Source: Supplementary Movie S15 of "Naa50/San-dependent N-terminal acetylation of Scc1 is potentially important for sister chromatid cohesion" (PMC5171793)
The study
The authors use fly genetics, biochemistry and live imaging to ask what the N-terminal acetyltransferase Naa50/San does in mitosis. They also test versions of Scc1, a subunit of cohesin, the ring-shaped complex that holds sister chromatids together.

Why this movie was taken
It is one of a set comparing cells with an empty plasmid, wild-type Scc1 or mutant Scc1, each with control or san RNAi. Here cultured Drosophila S2 cells were transfected with Scc1MP, in which the second amino acid is changed to proline, a change known to block N-terminal acetylation, and given control RNAi for 96 hours, so San is not depleted. Histone H2B-GFP marks chromosomes (green) and mCherry-α-tubulin marks microtubules (red). Panels, judged from the images: left, tubulin in grey; middle, H2B in grey; right, merge. Frames are maximum projections of 5 planes 0.8 µm apart, one every 30 s; the printed clock (h:min:s) runs from 00:00:00 to 01:46:00. The authors may have added an arrowhead to follow one object. No scale bar is visible in the first or last frame.

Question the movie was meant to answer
How do the chromosomes and the spindle behave over time in a mitotic cell expressing this mutant Scc1 when San is present?

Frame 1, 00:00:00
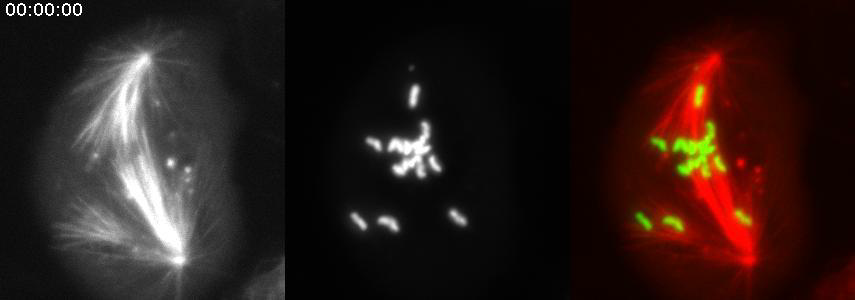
In this cultured fly cell, a microtubule spindle is trying to gather condensed chromosomes at its equator while cohesin should still hold each pair of sister chromatids together. Normally, kinetochores of the two sisters attach to opposite poles, and cohesion resists the pull, generating the tension that stabilises those attachments. The spindle checkpoint delays anaphase until all kinetochores are attached, then separase cuts the cohesin subunit Scc1 and the sisters part. The experiment asks whether Scc1 that cannot be acetylated at its N-terminus still supports this, with San present.

The cell is already in mitosis, but its chromosomes are not all aligned. Tubulin shows two focused poles joined by a long, bowed spindle, with a separate fan of microtubules splaying from one pole. H2B marks a loose cluster near mid-spindle, and at least four rods lie well away: one close to one pole, another near the opposite pole, and two along the splayed fan. A minute, dim H2B dot sits even closer to the first pole than its rod does; it may be a fourth chromosome, which is tiny in flies.

This could be late congression, or chromatids that have lost cohesion too early and been drawn poleward. The short, single-looking outlying rods fit separated chromatids, but a projection cannot show whether each is one sister or a tight pair. An ordinary anaphase is unlikely, since no two matched sets are moving apart.

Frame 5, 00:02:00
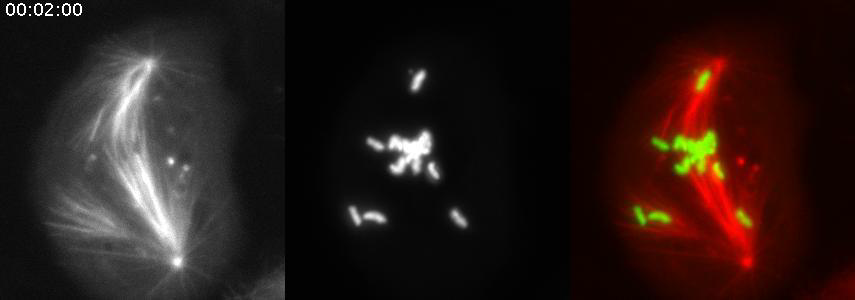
The spindle is still pulling on chromosomes without segregating them, so the cell remains in a mitosis with unaligned chromosomes. The outlying rod nearest one pole moves steadily closer to it, while a rod beside the central cluster drifts slightly toward the opposite pole. Poleward pull on these two is therefore not balanced from the other side. That fits single chromatids that have lost their sister, but also intact pairs held by only one pole.

In the central cluster, a protruding chromosome arm folds inward and the mass becomes somewhat more compact, so some chromosomes are still held near mid-spindle. The two rods on the side fan come together until they touch briefly, then lie almost end to end. Their microtubules are probably moving them, but contact does not show that they are sisters.

The two poles hold nearly the same distance apart and no matched sets separate, which again argues against ordinary anaphase. Two minutes is too short to separate slow congression from cohesion loss.

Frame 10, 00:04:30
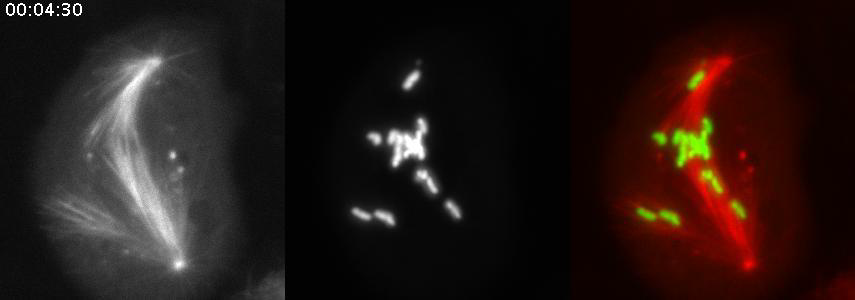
The spindle is now drawing chromosomes out of the mid-spindle cluster one at a time, so alignment is getting worse. The rod that was drifting from the cluster continues toward one pole, and by 00:04:00 a second, small two-lobed body has emerged behind it, touching it by 00:04:30. On the opposite side, a chromosome arm begins to extend from the cluster toward the other pole.

Movement is not only poleward: the rod nearest the pole these two are approaching backs away from it, toward the equator. Such reversals suggest attachments being released and remade, or plus-end motors pushing chromosomes outward. In other fly cells, single chromatids without cohesin shuffle between poles this way, but intact, wrongly attached pairs can also reverse. The two lobes might be paired sisters or a folded chromosome.

The side-fan rods touch and then part, so their contact was transient. Spindle length is nearly unchanged, and this piecemeal loss is not a synchronous anaphase. It favours weakened cohesion modestly, without proving it.

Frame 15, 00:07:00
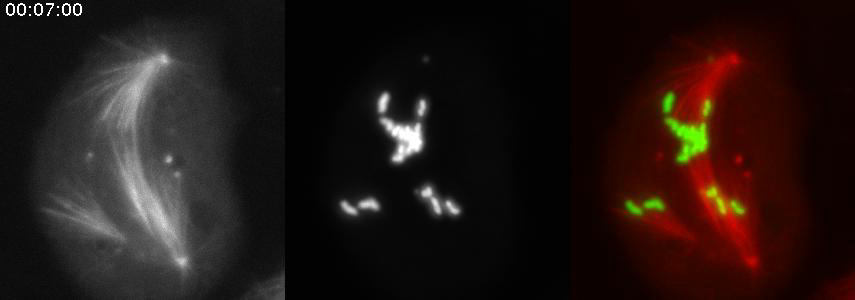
The spindle keeps moving individual chromosomes both toward and away from its poles, so they are exchanged with the equator rather than segregated. The arm noted earlier draws out of the cluster and breaks away as a separate rod between 00:05:00 and 00:05:30. It then stalls and drifts back until it nearly touches the cluster. The rod already on that side continues its retreat from the pole and reaches the cluster by 00:07:00, while the small body beside the cluster rejoins it.

On the other side, the two-lobed body and the rod ahead of it move poleward, away from the cluster, and catch up with the nearly stationary outermost rod.

The escaped rod is slimmer and dimmer than its neighbour, so it may be a single chromatid, but a small intact chromosome could look the same. Quick release and reversal fit unstable attachments without sister tension. Spindle length holds, so this is still not anaphase. The side fan now narrows to a point short of the pole, so it may be only weakly connected there.

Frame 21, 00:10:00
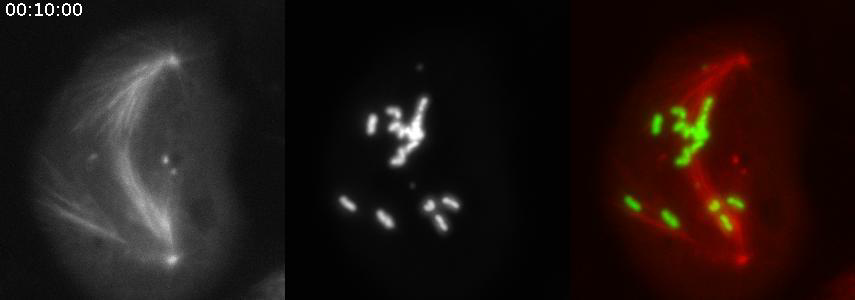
The spindle is still shuffling individual chromosomes and now strings out the central cluster along its axis, without anaphase. The slim rod that had escaped rejoins the cluster by 00:07:30, then is drawn poleward again from 00:09:00 while still touching it. An arm on the opposite side reaches toward the other pole. These opposing pulls show that some chromatin there still holds together, through remaining cohesion or simple entanglement. The rod retreating from the pole passes alongside the cluster and comes free by 00:09:30, so it never settled at the equator.

Near the other pole, one rod slides poleward past its nearly stationary neighbour, which mostly turns in place. A second minute H2B dot separates from the two-lobed body here and lies between it and the cluster, while the first stays beside the opposite pole. The two are almost equally bright, so they could be the separated sisters, or the homologues, of the tiny fourth chromosome; brightness cannot tell which. On the side fan, one rod moves along the microtubules toward the fan's point while the other stays, so the two part independently.

Each rod moves alone, which favours single chromatids, though singly attached pairs remain possible. The pole-to-pole distance barely changes.

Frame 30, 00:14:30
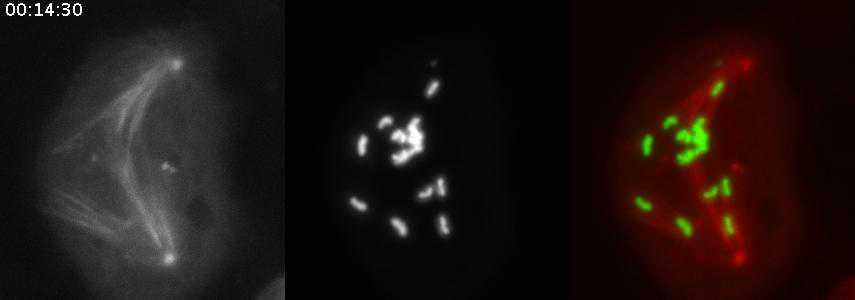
The spindle goes on pulling chromosomes out of the central cluster one by one while returning others toward the equator, so alignment is still not improving. The rod at the cluster's poleward tip parts from it by 00:11:00, touches it again at 00:12:00, then breaks free by 00:13:00 and continues toward that pole. A curved rod beside the cluster also comes loose but barely moves away, so it may lack a strong pull.

Near the opposite pole, two bodies move back toward the equator while the third stays close to the pole. The two-lobed body opens into one bent rod as it goes, so its lobes were more likely a folded chromosome than paired sisters. The second minute H2B dot moves equatorward and joins the cluster by about 00:12:00, while the first stays beside its pole, so these two small chromatin bodies also move independently.

A microtubule branch from the first pole now reaches toward the side fan, possibly capturing peripheral chromosomes. Pole separation hardly changes, so unstable, one-sided attachments still fit better than anaphase.

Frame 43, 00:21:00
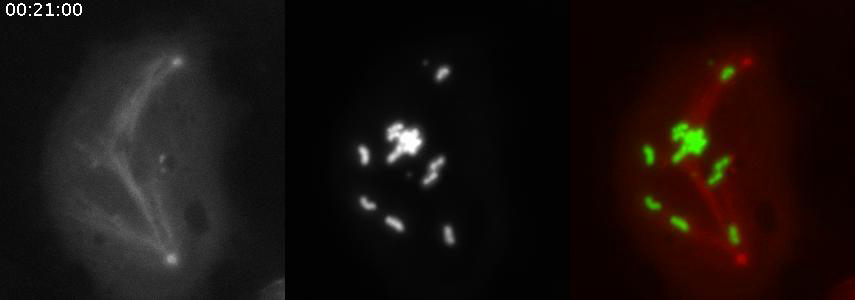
The spindle now recovers some chromosomes toward its middle without biorienting them, so this is partial re-gathering, not metaphase. The curved rod that had come loose beside the cluster returns and touches it by 00:21:00, and the cluster becomes more compact. The two rods that had left one pole first part slightly, then travel equatorward, meeting end to end by 00:20:00 and overlapping at their tips. Polar ejection or plus-end motors could drive this; their contact does not make them sisters.

The escaped rod on the other side keeps moving poleward until about 00:18:00, then stalls near its pole, where the first minute H2B dot also stays. The second dot reappears from the cluster at about 00:17:00 and heads toward the opposite pole, so the two small bodies now lie on opposite sides of the equator.

The side fan now converges on the spindle pole, so its microtubules are, at least by this time, tied to that pole. One of its rods moves poleward, then reverses after 00:16:30. Meanwhile the branch from the other pole shortens. Constant pole spacing and single-rod reversals still favour chromatids with unstable attachments, though mono-attached pairs remain possible.

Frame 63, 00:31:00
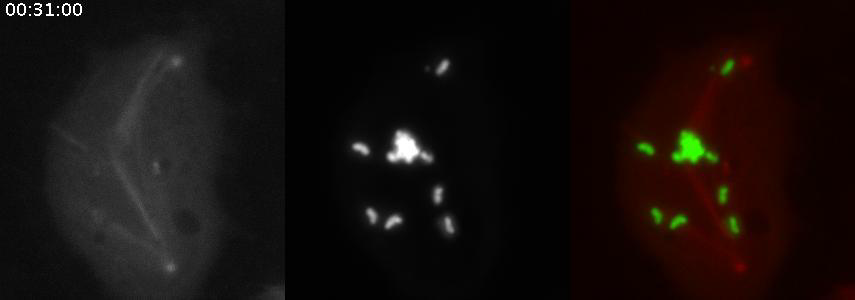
The spindle still exchanges single chromosomes between pole and equator without aligning them, now 31 minutes into the recording. The two rods that had met end to end pivot about their touching tips into a V, straighten into a line by 00:27:30, then part. One reaches the cluster by 00:31:00 while the other is drawn back toward the pole. Their contact was a temporary, hinge-like sticking, and each then answered its own pull, as expected of chromosomes with independent attachments. The second minute H2B dot also travels poleward, to beside the rod already there, while the first stays by the other pole. The two equally faint bodies thus end near opposite poles, as separated sisters could, although they were never seen joined.

From about 00:24:30 a microtubule bundle runs from the cell margin toward mid-spindle, and the rod beside the cluster ends up turned and shifted outward, in line with it. The bundle may have captured that rod or grown from its kinetochore. The two side-fan rods rotate and draw close.

The cluster compacts, yet pole spacing grows only about 5%, so this is not anaphase. Tubulin dims everywhere, partly from bleaching, but since about 00:05 the fibres have faded faster than the cytoplasm, from just over four times its brightness to about twice. Bleaching alone should dim exchanging polymer and free tubulin alike, so the spindle has probably been losing microtubules since early in the recording.

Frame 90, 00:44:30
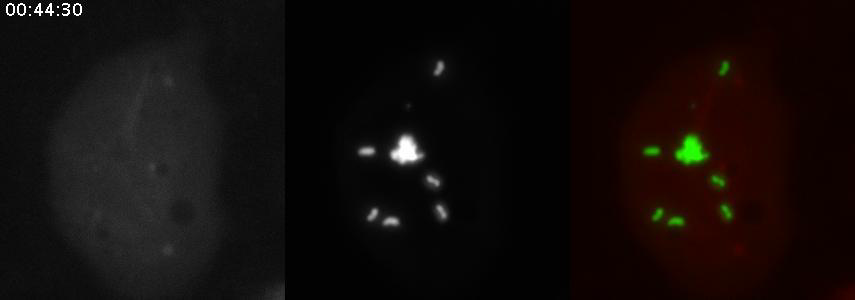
The spindle is now coming apart, and chromosome movement slows with it. Its fibres fade further, from about twice the brightness of the surrounding cytoplasm to one and a half times, most clearly in the half-spindle with the fan, so depolymerisation continues alongside bleaching. The pole foci hold their spacing until about 00:35, then steadily approach, ending almost a fifth closer, the opposite of anaphase elongation. Beside one pole the last strong bundle keeps running from the cluster to the neighbouring rod, while the pole focus slides inward past them. That centrosome has probably come loose from its fibres, so the convergence reflects detachment as well as shortening. Cumulative light damage or mitotic fatigue could be responsible.

Early on, the rod touching the cluster merges into it, and the next rod moves equatorward but stalls short of it after about 00:36. The first minute dot, which had stayed beside its pole, also leaves and creeps equatorward. Other rods then mostly pivot or drift, as expected when attachments no longer exert strong pull. The central mass loses most of its protruding arms between about 00:31 and 00:42 and rounds up, probably because weakening fibres no longer stretch it.

Chromosomes remain condensed and scattered, so the cell has neither aligned them nor left mitosis.

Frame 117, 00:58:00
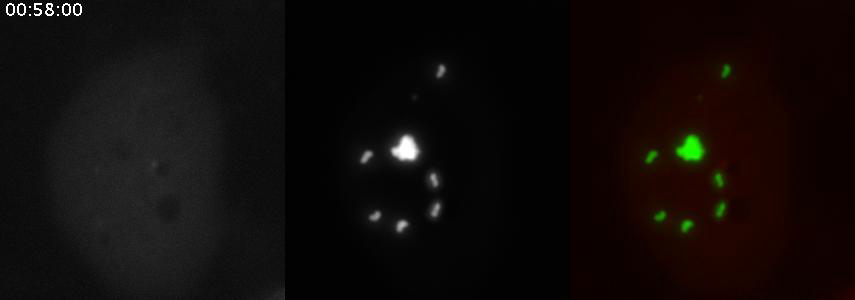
The spindle has now effectively gone, and the chromosomes sit condensed where it left them. The last microtubule bundle and both pole foci fade into the cytoplasm, becoming undetectable by about 00:56. Cytoplasmic tubulin remains visible, and bleaching alone should dim both together, so this supports depolymerisation, although the faint signal could hide a few thin microtubules.

Chromosome behaviour agrees. The outlying rods mostly turn in place, and two of them, one beside the cluster and one across from it, swing back and forth. They shift only slightly, without a common poleward or equatorward direction, which looks like passive jostling rather than motor-driven transport. The central mass, already largely rounded, loses its last small protruding arm by about 00:53:30, which continues the relaxation that began while the fibres were fading.

The chromatin has not decondensed, so the cell has not slipped out of mitosis. Unattached kinetochores could be keeping the checkpoint active, but a failing, light-damaged cell could look the same. Evidence about cohesion therefore rests on the earlier independent rod movements.

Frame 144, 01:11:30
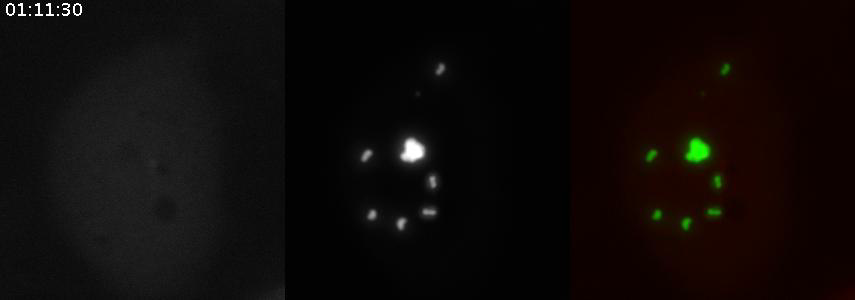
The chromosomes now lie in a cytoplasm with no detectable spindle, and they turn without being transported to any pole. The clearest change is in one outlying rod, which pivots about 55 degrees almost on the spot, most of it between about 01:06 and 01:08. The rod beside the cluster tilts and swings back. The central mass rotates in the opposite sense to the pivoting rod and moves by about a third of its own diameter between about 01:04 and 01:08, while most rods around it keep their places. These motions share no pole or equator, and their differing directions rule out rotation or drift of the whole cell. Thermal jostling or cytoplasmic flow is probably enough, though a few microtubules too faint to see could contribute.

Several rods show a faint waist between two lobes. This could be the centromere of a single two-armed chromatid, but the projection cannot exclude paired sisters.

H2B stays compact and tubulin diffuse, with no nucleus re-forming and no cleavage. The cell therefore remains in a mitotic-like state, either checkpoint-arrested or simply failing, and adds little new evidence on cohesion.

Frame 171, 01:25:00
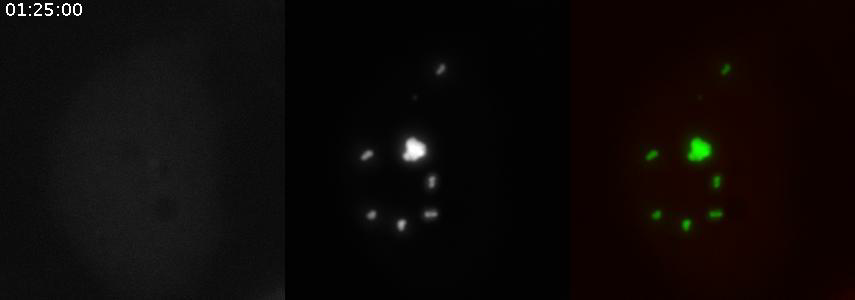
The chromosomes are now almost at rest, with no detectable spindle to move them. Over 13.5 minutes every outlying rod keeps its place relative to the central mass. The rod across from the cluster settles at a slightly flatter angle, the one beside the cluster rocks a little, and the minute H2B dot shifts only slightly. Even the pivoting seen earlier has largely subsided. Rods lying free in fluid cytoplasm should keep turning, so their surroundings are probably crowded or stiffening, or whatever weak force moved them before has faded.

H2B remains compact, tubulin remains diffuse and very dim, and there is no nucleus re-forming or cleavage, so the cell has still not exited mitosis. A live checkpoint arrest is possible, but the near-stillness makes a failing, probably light-damaged cell somewhat more likely. The two-lobed rods do not come apart, but with no spindle pulling on them this says nothing about cohesion.

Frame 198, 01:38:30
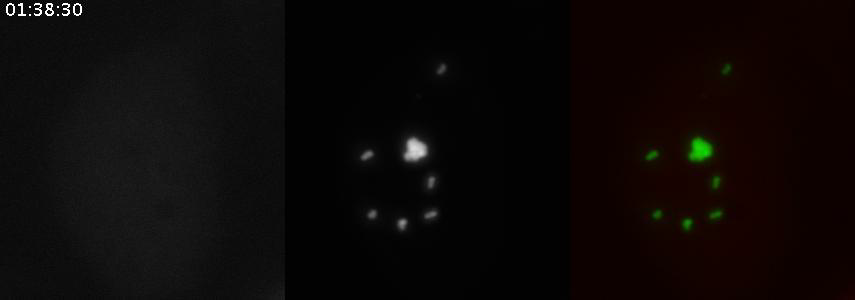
The chromosomes remain condensed and almost motionless, and there is still no detectable spindle to move them. Over another 13.5 minutes each outlying rod keeps its place. The clearest change is a slight tilt, roughly 20 degrees, of the two-lobed rod nearest the former pole, which its neighbours do not share. Such small, isolated turning fits passive jostling in a crowded or stiffened cytoplasm, and gives no sign that a spindle is being rebuilt.

H2B dims on the rods and the central mass alike, and the minute dot fades almost to nothing without visibly moving. Because the chromatin outlines stay equally compact, this is probably bleaching rather than decondensation or loss of a chromosome. The central mass still shows tightly packed lobes, with no smooth nucleus forming around it.

The cell has therefore not exited mitosis. The continued stillness again leans toward a failing cell, though a checkpoint arrest is not excluded, and cohesion is not being tested here.

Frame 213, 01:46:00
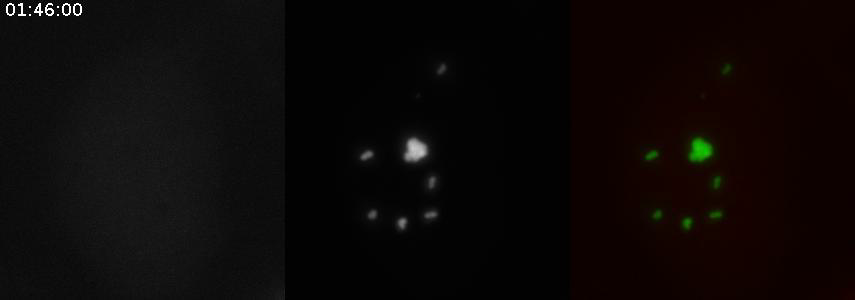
The chromosomes stay condensed and essentially still through the last 7.5 minutes, with no spindle detectable, so the recording ends with this cell never having been seen to align its chromosomes, enter anaphase or leave mitosis. Every outlying rod keeps its place and angle to within flicker, and the central mass keeps its packed lobes. The minute H2B dot is faintly visible again in the same place, which confirms that its near-disappearance was a detection limit, perhaps helped by a small focus change, and not loss of a chromosome.

Taken together, the first half hour carries the evidence: rods left a central cluster one by one and reversed independently between the poles. This best fits chromatids that lost cohesion early although San was present. Control RNAi should leave the cell's own Scc1 in place, so if the mutant is the cause it would have to do more than work poorly: it probably displaces or poisons normal cohesin. Paired but wrongly attached chromosomes remain possible, however, and one cell cannot assign the cause. The later spindle loss may be light damage.

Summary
In mitosis, a microtubule spindle attaches sister kinetochores to opposite poles. Cohesin resists the pull until anaphase, and the resulting tension stabilises correct attachments. This cell is already in mitosis at 00:00:00, with two focused poles, a loose mid-spindle cluster and several H2B rods scattered toward both poles and along a side fan. Until about 00:31 the spindle moves chromosomes one at a time: rods leave the cluster, stall, reverse and sometimes rejoin it, while pole spacing stays within about 8%. Two minute, equally faint dots, probably fourth chromosomes, also move independently and by 00:31 lie near opposite poles. Spindle fibres fade relative to cytoplasmic tubulin from about 00:05, so microtubules are probably lost throughout. From about 00:35 the pole foci approach each other, one apparently coming loose from its fibres, and transport slows. The cluster rounds up mainly between 00:31 and 00:42. No spindle is detectable after about 00:56; the rods at first pivot in place, and from about 01:12 they are nearly still. At 01:46:00 the chromosomes remain condensed, with no alignment, anaphase, cleavage or new nucleus seen.

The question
The movie answers this partly. In this Scc1MP cell with San present, chromosomes stay scattered and shuffle individually on a bipolar spindle that never segregates them (00:00:00 to 00:31:00, especially 00:04:30 to 00:14:30). In the companion control-RNAi movies, the empty-plasmid cell (S11) goes from plate to anaphase within 2.5 minutes, and the wild-type Scc1 cell (S13) forms a plate and divides by about 27 minutes. The San-depleted cells (S2, S12) and the San-depleted Scc1MP cell (S16) show scattering like this one. In fly embryos whose cohesin is cut, single chromatids likewise lose attachment, reorient and move between poles (PMC2258333). Premature sister separation is therefore the best reading. Fly chromosomes stay cohered until more than 80% of cohesin is lost (PMC6168270) and control RNAi should spare the cell's own Scc1, so the mutant would probably have to act dominantly, by displacing or poisoning normal cohesin. No sister pair is seen splitting, however, and scattering precedes the recording. Wrongly attached pairs, or uncoordinated cohesion loss during an unseen metaphase arrest (known in human cells, PMC3149067), remain possible. Each condition is one cell here, and a proline at position two could harm Scc1 in ways other than blocking acetylation.

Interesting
1. The spindle fades from about 00:05 and vanishes by 00:56 while chromatin stays condensed. Fibres dim faster than cytoplasm, so I am fairly confident of real microtubule loss. The S16 cell, followed equally long and also bleaching heavily, loses its spindle within a few minutes at about 01:02 to 01:06, whereas the San-depleted S2 cell, which barely bleaches, keeps its spindle for the full hour. That points toward light damage more than arrest alone, but it rests on three cells. Imaging sparsely, and fixing unimaged cells at matched times for tubulin, cyclin B and BubR1, would test it.

2. The central mass stays together and rounds up as the fibres weaken (00:31 to 00:42), although other rods had roamed freely. It could retain cohesion, be entangled, or be held by sticky chromosome surfaces. The rounding is clear; the mechanism is a guess. Centromere and chromosome FISH, or rapid TEV cleavage of a cleavable Scc1, would test it.

3. Microtubules serve off-axis chromosomes: a side fan lies along two rods, and a margin-to-middle bundle lines up with another (00:24:30 to 00:31). Kinetochores may be capturing or nucleating these fibres; confidence is low, since a projection can align separate structures. Kinetochore and EB1 markers, followed in 3D, would show contact and growth direction.

